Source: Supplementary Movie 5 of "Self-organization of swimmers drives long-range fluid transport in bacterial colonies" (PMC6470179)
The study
The authors grow colonies of flagellated bacteria (Proteus mirabilis, Escherichia coli, Bacillus subtilis) on agar, film the cells at the colony edge, and ask how motile cells move there and what physical interactions govern that motion.

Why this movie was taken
It examines a swimming mutant for comparison with wild-type colonies. The cells are smooth-swimming B. subtilis; the only such strain listed is DK2178, a cheB deletion in the 3610 background. These cells have flagella and swim, but cannot switch flagellar rotation direction on their own. The view is a single phase-contrast panel at the edge of a colony on an agar plate, seen at single-cell scale. There is no fluorescent marker. The methods give 2.0% LB agar, about 85% humidity and a 40x objective for B. subtilis colonies; these are assumed to apply here. Printed time runs from 0.03 to 6.67 s over 200 frames (about 30 frames per s, real time). Scale bar 20 µm.

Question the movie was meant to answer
How are smooth-swimming cells oriented at the colony edge, how do they move there, and does either change over time?

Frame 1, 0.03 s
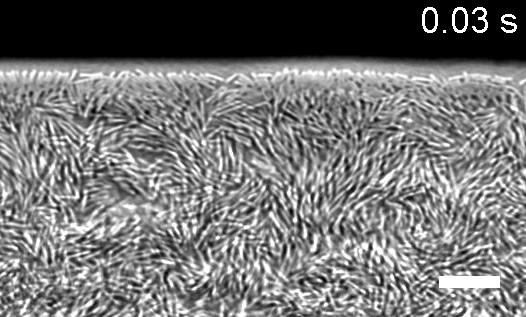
These are flagellated *Bacillus subtilis* rods at the edge of a colony on hydrated agar, swimming in the thin fluid layer that the colony holds there. In this species each cell normally drives a bundle of helical flagella, and the chemotaxis pathway switches motor direction so that the cell tumbles and reorients. CheB demethylates the chemoreceptors; without it, this mutant propels itself but does not switch on its own. Any turning should therefore come from collisions, alignment with neighbours, fluid flow or the liquid boundary. The experiment asks whether edge organisation persists without switching.

At this moment the rods are densely packed right up to the boundary. A narrow cell-free band, probably the liquid meniscus, separates the outermost row from bare agar, which suggests that surface tension confines the swimmers. Many cells in that row point their ends outward or obliquely, while short stretches lie flat along the border. Short, dot-like profiles just inside may be rods tilted out of the plane. Farther in, neighbours align side by side in curved patches of differing direction, as expected for crowded rods, and toward the interior their outlines overlap, probably because cells are stacked. One frame cannot reveal speed or direction.

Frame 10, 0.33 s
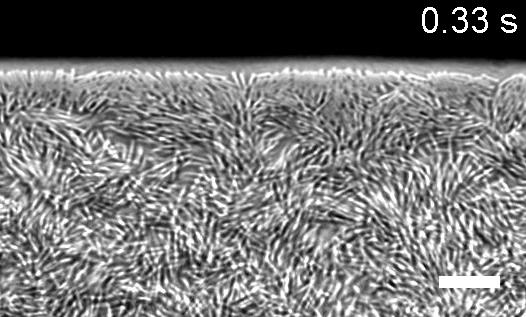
The smooth-swimming cells are in rapid collective motion, and the aligned patches inside the colony are replaced within 0.3 s. At about 10 to 20 µm from the border, rods that had arched together in one patch give way to crossing streams and then to a differently directed patch. Dense *B. subtilis* suspensions elsewhere swirl like this because each swimmer pushes fluid backward and is turned by its neighbours and the flow. Here the same forces are probably at work, so reorientation needs no motor switching.

The outermost row turns over far more slowly. Its outward-pointing groups hardly move along the border, and the row as a whole advances by less than 0.2 µm, too little to judge how strongly thrust pushes the liquid edge. The exception is near the middle of the border, where oblique and flat-lying rods part and a small fan of outward-pointing cells takes their place, with aligned rods behind it. An inner stream probably drove into the edge there. At the far right, cells slide along the border toward the middle at about 15 to 20 µm/s, and a rounded cluster forms behind them.

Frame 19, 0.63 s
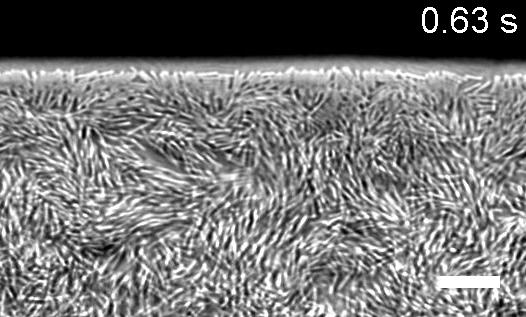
The swimmers keep turning one another into new streams, and some now align over longer distances. In the interior toward the left, short, crossing rods give way within 0.3 s to a stream pointing toward the border, which meets rods splaying sideways. Near the middle, a patch of nearly perpendicular rods, roughly 30 µm wide, assembles and then starts to tilt and bend. This fits the bending instability known for crowded pusher-type swimmers, whose own flow buckles any aligned patch, though collisions or flow from deeper layers could contribute.

The border is disturbed only locally. The rounded cluster at the far right opens into oblique rods, and outward-pointing cells then fill the outermost row there, so it was a passing arrangement, probably a small swirl against the edge. The central fan also closes as oblique and flat-lying rods cover the gap. Elsewhere, including the outward-pointing stretch at left, the row largely persists. Confinement at the meniscus alone is unlikely to hold these cells, because wild-type cells in the companion colony movie stream along a similar edge at roughly 30 µm/s. Cells that cannot switch are probably jammed against the border and one another.

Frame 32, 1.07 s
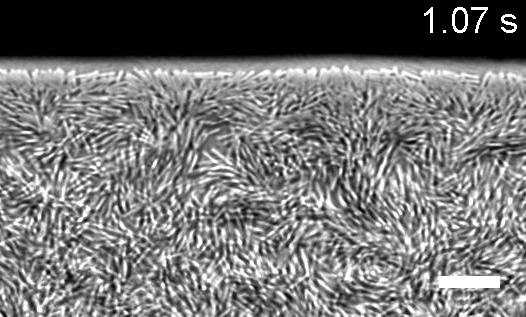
The swimmers break up their longest stream and rebuild order in other directions, again without needing motor switching. The border-parallel stream left of centre stays coherent until about 0.77 s. It then buckles into arching, crossing rods within roughly 0.1 s, which supports the bending instability suggested earlier. About 20 µm inside the border, rods separate around a small patch lacking sharp cells. The patch opens near 0.93 s and is partly refilled by a fan of rods by 1.07 s. Diverging streams probably left a brief cell-poor pocket there, although cells moving out of focus could look the same. Deeper on the right, rods now curve around a common centre, as in a small vortex.

At the edge, a queue begins to form. Outward-pointing groups at far left and right of centre barely move, while oblique and flat-lying cells between them run along the border toward the right-hand group at 10 to 20 µm/s and stop on reaching it. In crowded *E. coli* swarms, jammed cells escape by reversing, usually through motor switching (PMC7326100), so a mutant that does not switch may stay stuck longer. At far right, oblique rods settle flat along the border.

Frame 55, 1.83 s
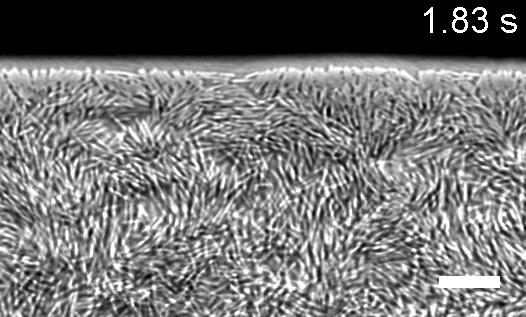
The swimmers build their broadest border-parallel band so far, then bend it. The brief pocket and the deep vortex on the right are both gone by about 1.2 to 1.3 s. By 1.33 s, rods about 10 to 35 µm inside the border line up over more than 50 µm. The band arches toward the border by 1.57 s, with nearly perpendicular rods packed beneath it, and that lower patch breaks into crossing rods by 1.70 s. A flatter arch remains at 1.83 s. Inner cells swimming or being carried outward probably push the band up, with the pusher instability adding to the bend. The band outlasts the deeper patches, so the nearby border may stabilise parallel alignment.

The outermost cells right of centre stay pointing outward along a gently bulging stretch of meniscus and move less than 1 µm/s along it. Cells keep running along the border into this group. Until about 1.6 s they travel at about 25 µm/s some 15 µm away and at under 5 µm/s where they meet it, so the upright cells block their path. Flat-lying rods occupy the dip beside the bulge by 1.83 s. Left of centre, outward-pointing cells reappear late within a flat stretch, so edge orientation can change locally.

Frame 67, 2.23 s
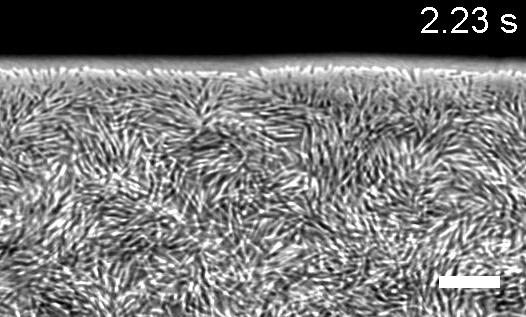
The swimmers dismantle the border-parallel band, which weakens the earlier idea that the border stabilises it. The arch persists in altered form until about 2.10 s, then tilts. By 2.17 to 2.23 s, rods left of centre converge on a point roughly 15 µm inside the border, and only short parallel remnants survive. One remnant abuts nearly perpendicular rods, so neighbouring domains can meet abruptly before collisions and flow blend them.

Deeper cells form short-lived swirls. Right of centre, rods curve around a centre about 35 to 45 µm inside the border from roughly 1.90 to 2.10 s, then lose that pattern by 2.23 s. Shear beside the adjacent, steeply angled column probably rolls them up. Another swirl, at left, comes and goes around 2.0 s.

The bulging edge keeps its outward-pointing cells, while more of them appear on its left flank beside the flat row. Neighbours or arriving cells probably tip rods upright there, with no motor switching required.

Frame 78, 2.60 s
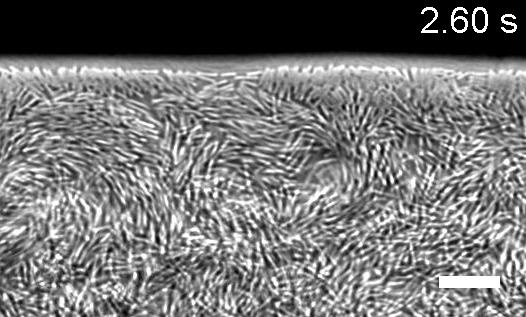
The swimmers reorganise from the converging point into wider curved domains. That convergence is lost by about 2.43 s, and border-parallel rods then stream beneath the dip in the edge. At left, rods line up along an arch more than 40 µm wide by 2.60 s, curving around a centre about 35 µm inside, like part of a large vortex. Alignment and shared flow can thus still build order over many cell lengths without motor switching, while a column of nearly perpendicular rods deeper in the middle comes and goes.

Right of centre, the parallel stream bends inward beside the steep rods under the bulge. A small pocket lacking sharp cells appears inside this turn from about 2.47 to 2.53 s and persists, with curved rods around it. Shear probably rolls up a swirl there and leaves its core cell-poor, although cells leaving focus remain possible.

At the edge, flat-lying rods replace the newly upright cells on the bulge's left flank, so that tipping was brief. The bulge keeps its outward-pointing row, meeting the flat row abruptly.

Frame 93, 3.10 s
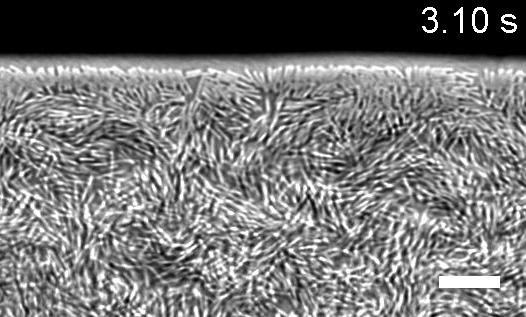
The swimmers clear the small pocket by 2.70 s, when an oblique stream crosses its position and runs from beneath the dip into the colony. Filling this fast fits a core opened and closed by moving streams, though cells returning to focus could also contribute. The stream breaks up by 2.83 s. By 2.93 s, rods right of centre build an arch that reshapes but persists at 3.10 s, curving around a centre about 40 µm inside the border. At left, the large arch shrinks into a shorter, wavy band, as expected if the pusher instability keeps buckling aligned domains.

The edge now changes more than before. Flat-lying rods in the dip slide along the border away from the bulge at about 20 to 25 µm/s. As they leave, a fan of outward-pointing and oblique cells spreads next to the bulge by 3.03 s, with a narrow column of steep rods behind it by 3.10 s. Inner swimmers probably entered the space or tipped up the remaining flat cells, blurring the abrupt junction with the bulge's upright row. A small wedge lacking sharp cells opens to the left of the fan, probably where the sliding rods pull apart from those behind. The bulge's own row stays put.

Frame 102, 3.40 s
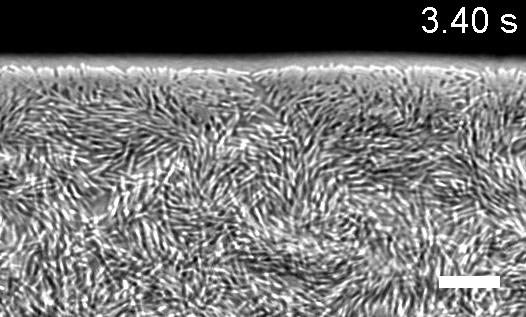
The swimmers flatten the arch right of centre into a broad border-parallel band. Rods first tighten into nested arcs by 3.17 to 3.23 s, bending around a centre roughly 30 to 35 µm inside the border like half a vortex, while steep rods fan out beneath. By 3.30 s the arcs open into near-parallel rods, and at 3.40 s this band spans about 40 µm, with steeper rods at its left end and a small rounded swirl below it. Streams from deeper in the colony probably bent the domain, then shear and side-by-side alignment straightened it. Bending is thus not always the end of an aligned domain, a refinement of the instability picture.

At the edge, the outward-pointing fan proves brief. The wedge closes by about 3.17 s, the steep column narrows to a seam, and flat or oblique rods reoccupy the dip by 3.30 s. The abrupt junction with the bulge's upright row returns, so the differing edge domains probably recover through neighbour packing at the meniscus, without motor switching.

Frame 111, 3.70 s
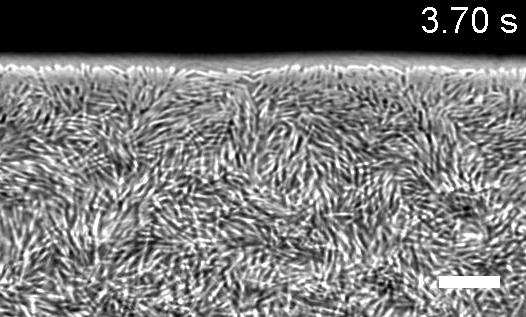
The swimmers bend the border-parallel band again, so its straightening was only a pause. The band holds right of centre until about 3.50 s, arches from 3.57 to 3.63 s, and by 3.70 s curves steeply into the colony on its right side. The small swirl beneath it lasts until about 3.50 s and is gone by 3.57 s.

Below the dip in the edge, about 30 µm inside, a small patch lacking sharp cells appears at 3.57 to 3.60 s. By 3.63 s, bowl-like curved rods occupy it, and by 3.70 s elongated nested arcs sit there beside a column of steep rods. As with the earlier pockets, diverging streams probably thinned the cells before shear wound neighbours in, although focus changes remain possible.

The outermost row keeps its flat dip and upright bulge although a steep column forms behind it. Inner steep rods therefore do not always tip the edge cells; thrust direction or local packing probably decides.

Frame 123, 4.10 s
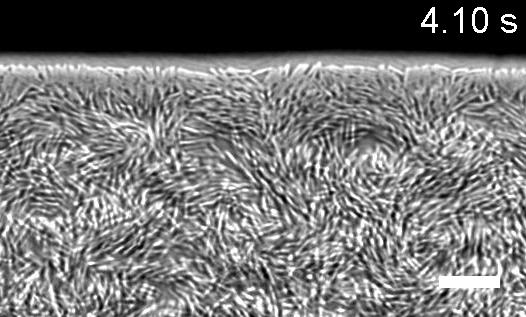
The swimmers unwind the nested arcs by about 3.83 s and roll up a new swirl farther right. By 4.03 s rods under the bulge arch over a dim patch roughly 25 µm inside the border, and by 4.10 s tightly curved rods lie beneath it. As with earlier pockets, a turning core probably becomes cell-poor, though defocus remains possible.

Deeper on the right, a stream slanting away from the border meets a steep column that is strongest near 3.90 s. The column fans out by 3.97 s, and an oppositely slanted band fills the region by 4.10 s. Replacement by incoming cells and turning by shear could both contribute; neither requires motor switching. A long oblique stream also forms from below the dip into the colony, while rods farther left converge about 20 µm inside the border.

The edge keeps its flat dip, but the bulge's row becomes mixed: outward-tilted rods persist on its left flank, with short flat stretches to the right. Its upright order is thus also changeable.

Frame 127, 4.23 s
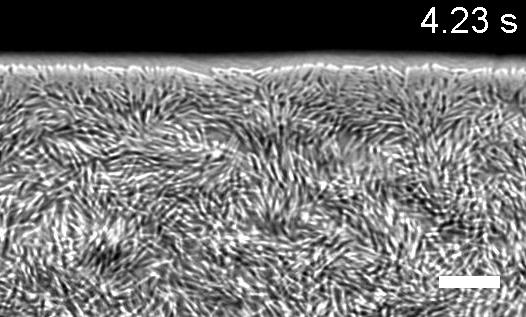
The swimmers lose the tight swirl under the bulge within about 0.03 to 0.07 s, as steep rods replace its curved lower part. The dim patch beneath the arch outlasts it and spreads to roughly 15 to 20 µm by 4.23 s. A turning core therefore does not explain this pocket well, so streams parting there, or cells leaving the focal plane, now seem likelier.

To its right, the slanted band swings nearly parallel to the border by 4.17 s, then breaks up as steep rods extend inward above it, forming a column by 4.20 to 4.23 s. Below the dip, the long oblique stream also gives way to a steeper column. Farther left, the convergence opens into a wavy, border-parallel band about 50 µm long, with steep rods packed above. Collisions and shared flow probably drive these turns, without motor switching.

The outermost row largely persists, although outward-tilted rods on the bulge's left flank now lie flatter.

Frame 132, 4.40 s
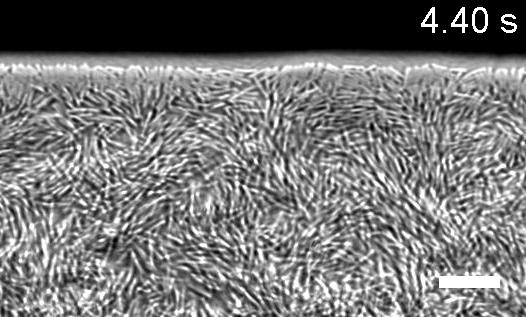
The swimmers rebuild order on a larger scale, joining curved domains under the bulge and left of centre. Under the bulge, steep rods occupy most of the dim pocket by 4.27 to 4.30 s, and only a shrinking remnant is left until about 4.37 s. Refilling 15 to 20 µm this fast would demand very quick sideways swimming, so cells probably also returned to focus from another depth, which weakens the idea that the pocket was simply empty.

Deeper there, rods curve into nested arcs, roughly 50 to 60 µm inside, by 4.33 s. On their right flank, a small slanted group lengthens into a stream about 45 µm long by 4.40 s, probably recruiting neighbours through alignment and shared flow. Left of centre, the wavy band breaks up by about 4.30 s, and oblique rods then arch around a small blurred patch about 40 µm inside.

The arch beneath the bulge and the steep column to its right persist. At the edge, outward-pointing groups stay locked in place, but flat-lying cells in the dip again slide away from the bulge, at 20 µm/s or more. The swimmers at the border are therefore motile, and those that stand still are probably held by packed neighbours.

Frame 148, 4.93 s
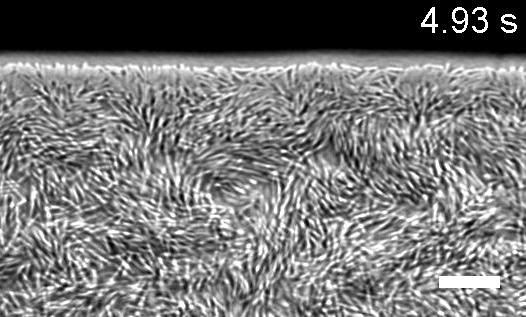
The swimmers turn the slanted stream on the right into a vortex, then lose it. The stream is breaking up by 4.50 s and steep, crossing rods replace it by 4.57 s. By 4.63 to 4.67 s nested arcs curve around a centre about 40 to 47 µm inside the border, to the right of the bulge. They lie nearer the border by 4.77 s, when a second, compact swirl about 30 µm inside turns up farther right. Steep rods separate the pair. Both open into steep and slanted rods by about 4.90 s. Collisions, alignment and shared flow probably wind up such swirls.

A patch under 10 µm wide without sharp cells lies at the first vortex's upper-left margin from about 4.67 s. It drifts little and outlasts the vortex, which again argues against a turning core and suggests streams parting there, though defocus remains possible.

By 4.93 s, left of this patch, rods form a flattened swirl about 40 µm inside, flanked by a steep column whose shear may help curve it. Most of the edge row keeps its orientation and place, so it still turns over more slowly than the interior.

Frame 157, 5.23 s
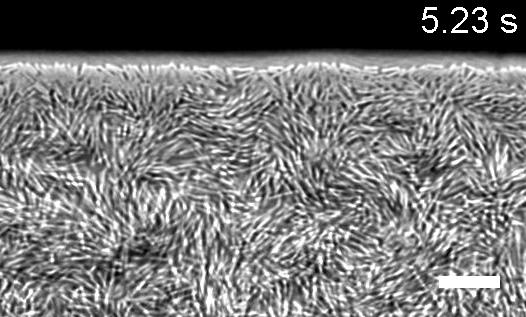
The swimmers open the flattened swirl left of centre and pass order to the layers around it. The swirl holds at 4.97 s, loosens into a shallow bowl by 5.03 s and is crossing short rods by 5.10 s. Rods above it form a border-parallel arch that turns wavy by 5.17 s and remains beneath the dip at 5.23 s. This again resembles buckling by the cells' own pusher flow.

On the right, the slanted patch under the bulge bends at its inner end into the parallel stream below, forming a bowl about 25 to 40 µm inside the border at 5.03 s. Cells there straighten to nearly border-parallel by 5.10 s, then split into slanted and fanned groups by 5.23 s. Where two streams meet, shear and alignment probably turn the rods, with no motor switching needed.

A steep, slanting stream now runs inward from beneath the bulge. The small blurred patch beside the former vortex is no longer distinct by 5.03 s. Most edge cells keep their orientation and place, but obliquely lying cells near the far right slide along the border at about 15 µm/s.

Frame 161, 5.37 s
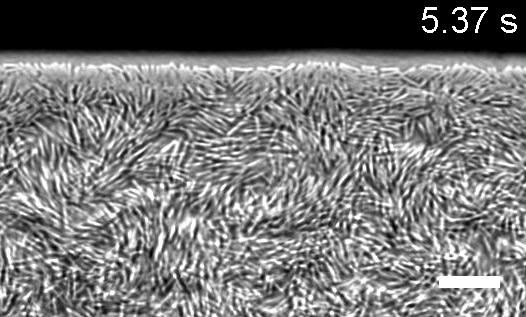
The swimmers drive two streams together left of centre and bend them where they meet. Rods there join into a slanting stream about 40 µm long by 5.30 s. By 5.33 s its inner side abuts an oppositely slanted group, and by 5.37 s the two form a V about 40 µm inside the border, with rods arching beneath it into a steep column. Collision and side-by-side alignment probably keep each arm ordered, while their combined flow bends the cells below, with no motor switching needed.

Below the bulge, the steep, slanting stream curves into a bowl at 5.27 s, then gives way to oblique, crossing rods. Beside it, the wavy arch below the dip becomes a flatter band whose inner rods curve as a partial swirl.

Small patches lacking sharp cells persist about 10 µm inside the dip from 5.27 s, with rods radiating around it, and about 20 µm inside at right from 5.30 s. Parting streams or tilted, defocused cells could explain both. Most of the outermost row barely changes, although cells near the far right keep sliding along the border.

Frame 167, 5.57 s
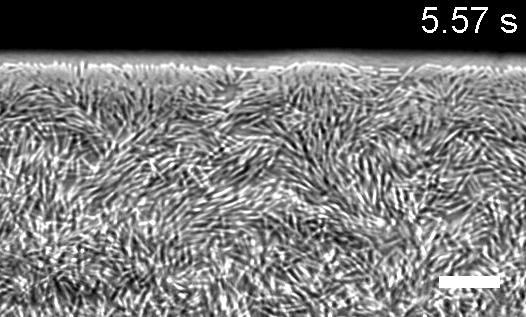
The swimmers lose the V left of centre and build a larger chevron beside it. By about 5.43 s the lower part of the V has rounded into a shallow bowl, and that bowl has broken into short, crossing rods by 5.53 to 5.57 s. The upper notch between the two slanting groups is still recognisable, but now sits about 25 µm inside the border. Its right arm widens into a broad slanting domain, probably as neighbours align with it.

Below the dip, the flatter band tilts up to join this domain, while rods running obliquely inward from beneath the bulge form the opposite arm from about 5.50 s. By 5.57 s each arm is roughly 40 µm long, and they meet about 25 µm inside the border. This suggests buckling by the cells' own flow, perhaps with inner cells pushing outward.

The blurred patch beneath the dip persists, whereas the right-hand one has given way to fanned rods. Edge cells mostly hold their orientation, including flat rods beside the bulge.

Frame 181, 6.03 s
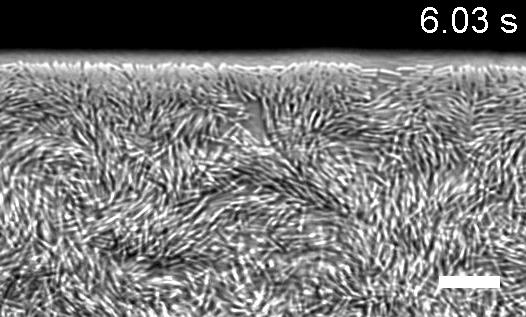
The swimmers dismantle the chevron and rebuild an arch of similar scale nearby. The chevron flattens by 5.63 s, and its joined arms have broken into steep and crossing rods by 5.73 to 5.80 s. Short, disordered groups fill much of the region at 5.87 s, before a slanting stream from deeper left of centre and an oblique stream from beneath the bulge join by 5.97 s. At 6.03 s they form an arch about 80 µm across, its crest roughly 30 µm inside the border. Reforming this fast suggests that streams repeatedly meet there and align neighbours, with pusher flow probably bending the result.

Above the crest, below the dip, a narrow wedge lacking sharp cells is distinct at 6.03 s, with crossing rods at its base. Parting streams probably opened it, though tilted or defocused cells remain possible.

The edge mostly holds its orientation. Right of the bulge, flat-lying rods form a longer stretch, loosely layered, showing that border alignment can also grow without motor switching.

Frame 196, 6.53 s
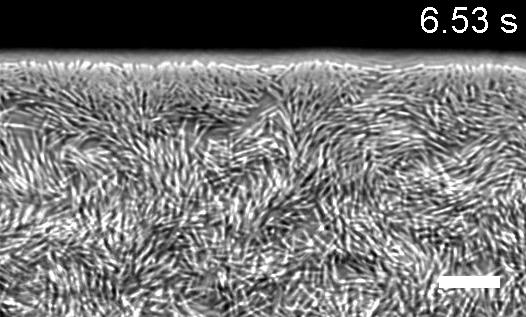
The swimmers break their large arch and rebuild order on both sides of it. By 6.20 s its crest has flattened into a shallow bowl of border-parallel rods, and by 6.30 s a slanting stream crosses that place toward the right. This stream feeds an arch under and beyond the bulge by 6.37 to 6.43 s, which becomes a wavy band about 60 µm long by 6.53 s. Growth by alignment, then buckling by the cells' own flow, probably explains this, again without motor switching. Left of centre, a small curl at 6.30 s opens into a column of nearly perpendicular rods.

The wedge below the dip closes by 6.20 s, and a slanted one lies there at 6.53 s beside fanned rods. At far left, a pocket persists from about 6.30 s and holds a few separate, sharp rods at 6.53 s, which favours genuine local thinning there over defocus alone.

Right of the bulge, flat-lying cells slide one past another along the border toward the bulge, individual rods covering about 10 µm in 0.35 s, and stack into a tighter row against it. Cells a few micrometres further in run the opposite way at similar or higher speed. Flat cells therefore still swim at the edge, while outward-pointing groups stay in place.

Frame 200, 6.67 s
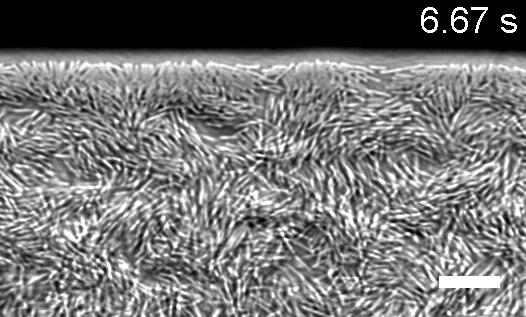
The swimmers turn aligned groups within about 0.1 s, once more without needing motor switching. At far left, nearly perpendicular rods about 20 to 40 µm inside the border tilt in successive steps and lie mostly border-parallel by 6.67 s. This progressive turning suggests that shared flow and alignment rotate a whole domain, though incoming cells may contribute. Slanted rods largely fill the nearby pocket.

On the right, the wavy band flattens by 6.60 s, then shortens, with steep rods below and a converging fan on its right. Below the dip, the slanted wedge closes as steep rods occupy it, while a dim patch to its left becomes a clearer lens, about 20 µm inside, with rods curving beneath. Parting streams probably opened it, though defocus remains possible.

Most edge cells keep their orientation and place. Across the movie, interior order continually forms and breaks without an obvious trend. The edge stays a patchwork of jammed, outward-pointing groups, some in place for about 6 s, and short stretches of flat-lying cells that slide either way. Its net motion along the border averages under 1 µm/s, so no directed edge stream develops.

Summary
Smooth-swimming *B. subtilis* rods, propelled by flagella, crowd a thin fluid layer bounded by a meniscus. They lack self-initiated motor switching, so collisions, side-by-side alignment and shared flow probably turn them. Inside the colony, aligned domains form and break within tenths of a second: border-parallel rods buckle near 0.77 s; a broad band forms by 1.33 s, arches by 1.57 s and is dismantled by 2.23 s; swirls appear near 4.03 to 4.10 s and 4.63 to 4.83 s; a chevron at 5.57 s gives way to an arch about 80 µm across at 6.03 s. These fit buckling known for crowded pusher swimmers.

The edge behaves differently. Groups of outward-pointing cells jam there and stay put, two of them for about 6 s, while short stretches of flat or oblique cells slide between them in either direction at about 10 to 30 µm/s. From 0.8 to 1.6 s, cells running along the border slow from about 27 µm/s to a standstill as they reach the upright group on the bulge.

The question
Edge orientation is mixed. In the band 1 to 5 µm inside the border, about 43% of positions are within 30° of perpendicular and 20% within 30° of parallel. The outermost row has almost no net motion along the border (mean under 1 µm/s), and its cells mostly hold their orientation while inner cells move collectively in streams, arches and swirls. Changes are local, such as the fan near 3.03 s and the flat row growing right of the bulge by 6.53 s; neither edge nor interior shows a clear trend.

The wild-type *B. subtilis* colony edge in the companion movie differs: 61% of the same band lies parallel and only 8% perpendicular, cells stream one way along the border at about 30 µm/s, and cells about 13 to 16 µm further in move the opposite way. A group jammed at that edge for about the first 1.3 s is then swept away. Interior swirling therefore does not require self-initiated switching, but the mutant fails to build the ordered edge stream. Inability to back out of collisions is the likely reason. In *E. coli* swarms jammed cells escape by reversing, usually through motor switching, although cells without switching can also reverse (PMC7326100). This compares one field of each strain, and individual cell polarity remains unresolved.

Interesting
First, the row and its roughly 5 µm cell-free rim shift outward together by 3 µm, steadily, at about 0.45 µm/s. The wild-type edge also shifts outward, at nearly 0.2 µm/s. Swimmers may push the liquid edge, osmotic water uptake may spread it, or the stage may drift. I am fairly sure of the shift, but not its cause. Fixed agar marks would exclude drift; immobile flagellated cells (*motB*) would test thrust.

Second, rods where the border bulges tend to point outward, while those in dips tend to lie flat. The association is moderate (correlation about 0.45 between local edge height and cell angle) and weakens later. Jammed outward thrust may deform the meniscus, or its curvature may orient cells. Asking which changes first, over many edges, would separate these.

Third, pockets lacking sharp cells recur about 10 to 40 µm inside, and some outlast nearby swirls (4.23, 4.93 s). They may be thinned regions where streams part, or cells at another depth. I am sure they recur, but unsure what they are. Fast volumetric imaging of fluorescent cells would decide.

